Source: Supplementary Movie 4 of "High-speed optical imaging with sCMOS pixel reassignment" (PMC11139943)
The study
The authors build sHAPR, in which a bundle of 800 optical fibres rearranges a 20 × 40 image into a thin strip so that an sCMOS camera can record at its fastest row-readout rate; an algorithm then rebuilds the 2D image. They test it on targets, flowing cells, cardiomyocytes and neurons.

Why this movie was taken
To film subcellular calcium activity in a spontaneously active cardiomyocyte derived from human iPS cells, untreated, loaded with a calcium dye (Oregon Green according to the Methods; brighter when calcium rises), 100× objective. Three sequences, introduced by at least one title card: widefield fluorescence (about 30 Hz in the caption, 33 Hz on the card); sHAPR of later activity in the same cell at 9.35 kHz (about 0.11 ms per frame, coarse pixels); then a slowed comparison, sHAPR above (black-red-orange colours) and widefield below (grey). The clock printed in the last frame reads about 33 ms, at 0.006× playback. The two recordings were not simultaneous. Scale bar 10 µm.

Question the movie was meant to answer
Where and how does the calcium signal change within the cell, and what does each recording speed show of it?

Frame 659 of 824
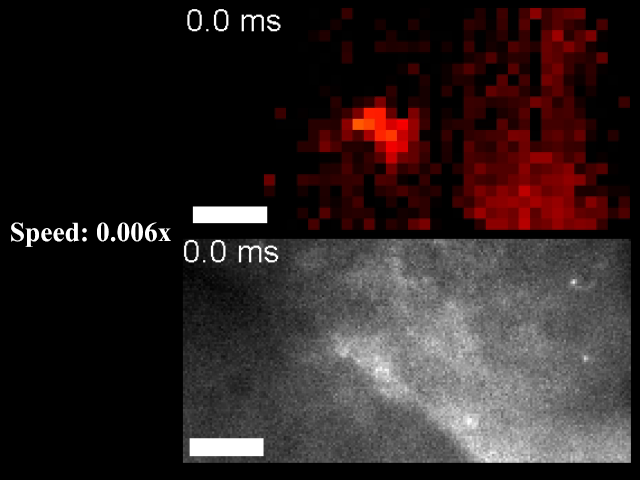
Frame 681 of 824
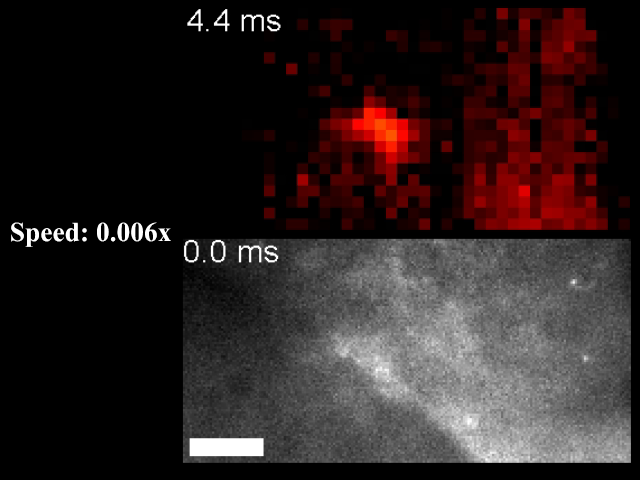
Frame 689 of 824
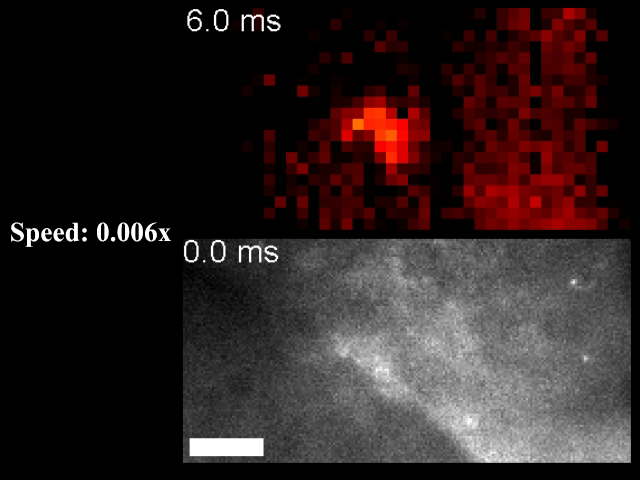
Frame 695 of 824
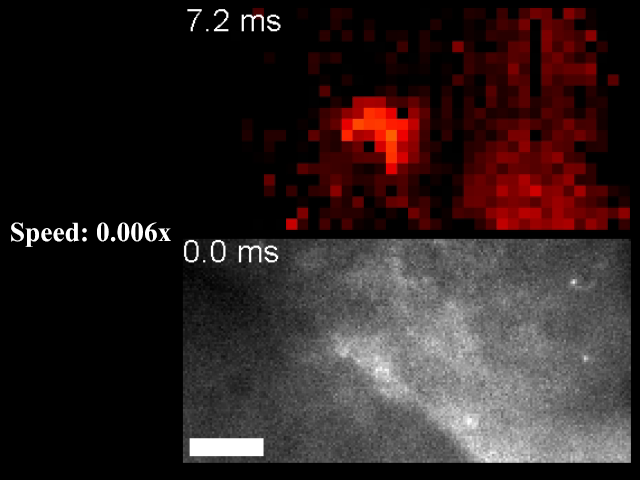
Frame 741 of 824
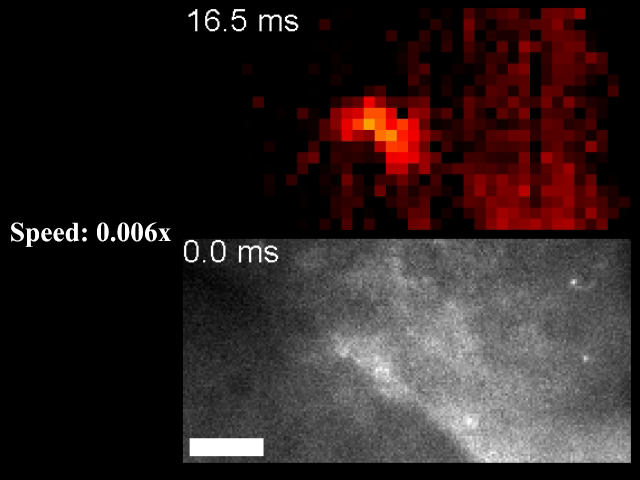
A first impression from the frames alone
A pre-formed focus loads slowly before calcium leaves it. Seen: a focus about 10 µm long is present at 0 ms, changes little for 4.4 ms, gains roughly 15% by 7.2 ms without moving its outline, and only then spreads, to the far side at about 6–12 ms and the tapering tip at about 17–26 ms. The centre keeps rising throughout. Established: single sparks typically peak in about 10 ms, so one synchronous burst should have risen faster. Inference: staggered opening of several clusters may raise local calcium until neighbours cross threshold, a foot that the 33 ms widefield exposure would hide. Dye kinetics, clipping at the display floor and pixel flicker could distort the onset.

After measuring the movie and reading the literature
Supposed slow loading is the late calcium rise
The slowed clip of one calcium release starts when the starting patch has already done about two-thirds of its rise, so what looked like slow loading before release is the later part of an outward-spreading release.

What is missing comes first. The claim needs high-rate traces of several releases aligned on their first rise. Only one release is slowed; the others are sampled every 33 ms or so. The foot therefore cannot be tested directly, and the first 14 ms of the slowed release are not shown at speed.

The slowed panel shows one local calcium release near the margin of a spontaneously active stem-cell-derived heart cell. The first reader saw a focus already present at 0 ms, rising slowly, and proposed that local calcium builds up before release spreads. Where the clip begins decides this. The slow panel reuses the full-speed data, and its random pixel pattern at 16.1-16.5 ms coincides with frame 463, stamped 1212.0 ms. Clip zero is thus about 1195.7 ms, and frame 461 shows the cell 14 ms earlier. The future focus is then near baseline, 0.10 on the display scale. At 0-2 ms it is 0.34 and it plateaus near 0.49: 61% of its rise was over, or 69% in the core, with the same 69% for a core chosen from other releases. The mean slope before the clip is at least 3.5 times that within it. Against a neat picture, the slope does not fall further inside the clip. So '0 ms' is mid-upstroke, not a foot; a foot in the unseen interval remains possible.

The outward spread is real in this release: half-maximum times lengthen with distance (r = 0.77) and the area above half its own maximum doubles. Across the movie, with the core defined from other releases and each region scaled to its own peak, the core leads the neighbouring ring in 5 of 7 onsets. One shows no lead and one barely spread. All seven come from one cell. The apparent speed, 172 µm/s (135-221), exceeds the commonly quoted 50-100 µm/s, but coarse pixels, blur and censoring make it rough. Recruitment of neighbouring release clusters is inferred, not tested.

The reader's pause and step exists in averages (-3%, then +16%). Scans give p of 0.02-0.04, in one event and after looking. A pre-release glow rose in 4 of 7 releases and fell in 3, so it is not supported.

The paper already describes this region as wave-like propagation of synchronous sparks and plots it in Fig. 3f-i. Its traces show a steep single rise with no visible foot at printed resolution. Fig. S5 concerns whole-cell beats. Repeat release sites in these cells are also in print. Nothing biologically new remains.

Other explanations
1. Staggered opening of clusters makes a slow foot before release (the reader's view): about 5%. For: marginal early pause. Against: most of the focus's rise preceded the clip and was faster on average. A foot in the unseen 14 ms is not excluded.
2. A real hesitation or second recruitment step at 3-7 ms, late in the rise: about 15%, compatible with the main explanation. For: scan p 0.02-0.04. Against: post hoc, 1 event.
3. Spread is only a threshold effect of a brightening blurred spot: about 7%. Against: area above half own maximum doubles; tip rises fourfold while the core rises 1.3-fold; own-peak scaling keeps the core lead in 5 of 7 onsets. For: widefield blur is unmeasured.
4. A constant bright structure at the focus: excluded. Core is 0.075-0.11 before this release and 0.02-0.03 before the next.
5. Bleaching or lamp change within the clip: unlikely. The lower-right reference stays near 0.16 in the clip; it does fall strongly over the whole 3 s, as do release peaks, so amplitudes are not compared between releases.
6. Heavy temporal smoothing makes a foot: unlikely. Pixel noise decorrelates in ~1.2 ms, although Methods state a 100 Hz low-pass.

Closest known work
Nearest: PMC11139943 (source, opened): same event, described as wave-like spread; no foot. What is left as new is only where the slow clip starts in the release and the core-lead count, neither a new biological finding.
PMC3567046 (opened): sparks repeat at the same site in human iPS-derived cardiomyocytes. Same: repeats from a preferred site. Differs: single sparks, 2.3 µm wide and 31 ms long, against a region over 10 µm wide lasting hundreds of ms.
PMC8706945 (opened): cites macrosparks as wave-initiation sites, models multi-cluster initiation, quotes wave speeds of about 50-126 µm/s. Differs: adult rat model.
PMC10205181 (opened): recurring spark sites suggest triggered saltatory recruitment of neighbouring clusters. Differs: sub-micrometre scale, adult rat ventricle.
PMC4874460 (opened): high-speed 2D/3D imaging of wave origins. Differs: relates origins to t-tubules; no foot in the passages read.
PMC5500000 (abstract only): local releases in pacemaker cells, high-speed camera.

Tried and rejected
Matched the slow clip to another release (frames 485/487): no match. Duplicate frames in the slow clip: none. A targeted null test giving p = 5e-5 was discarded because window and values came from the same data; replaced by scans. A first speed estimate from binned medians (about 110 µm/s) was replaced by the bootstrap fit, 172 µm/s, which fits the quoted cardiac range less well. A first lead-count used a wrong onset frame for the last release and was redone. A precursor seen in one release did not hold across 7. Aligning all releases on first rise was not possible. Movie 5's slow clip is too dim to test a foot.

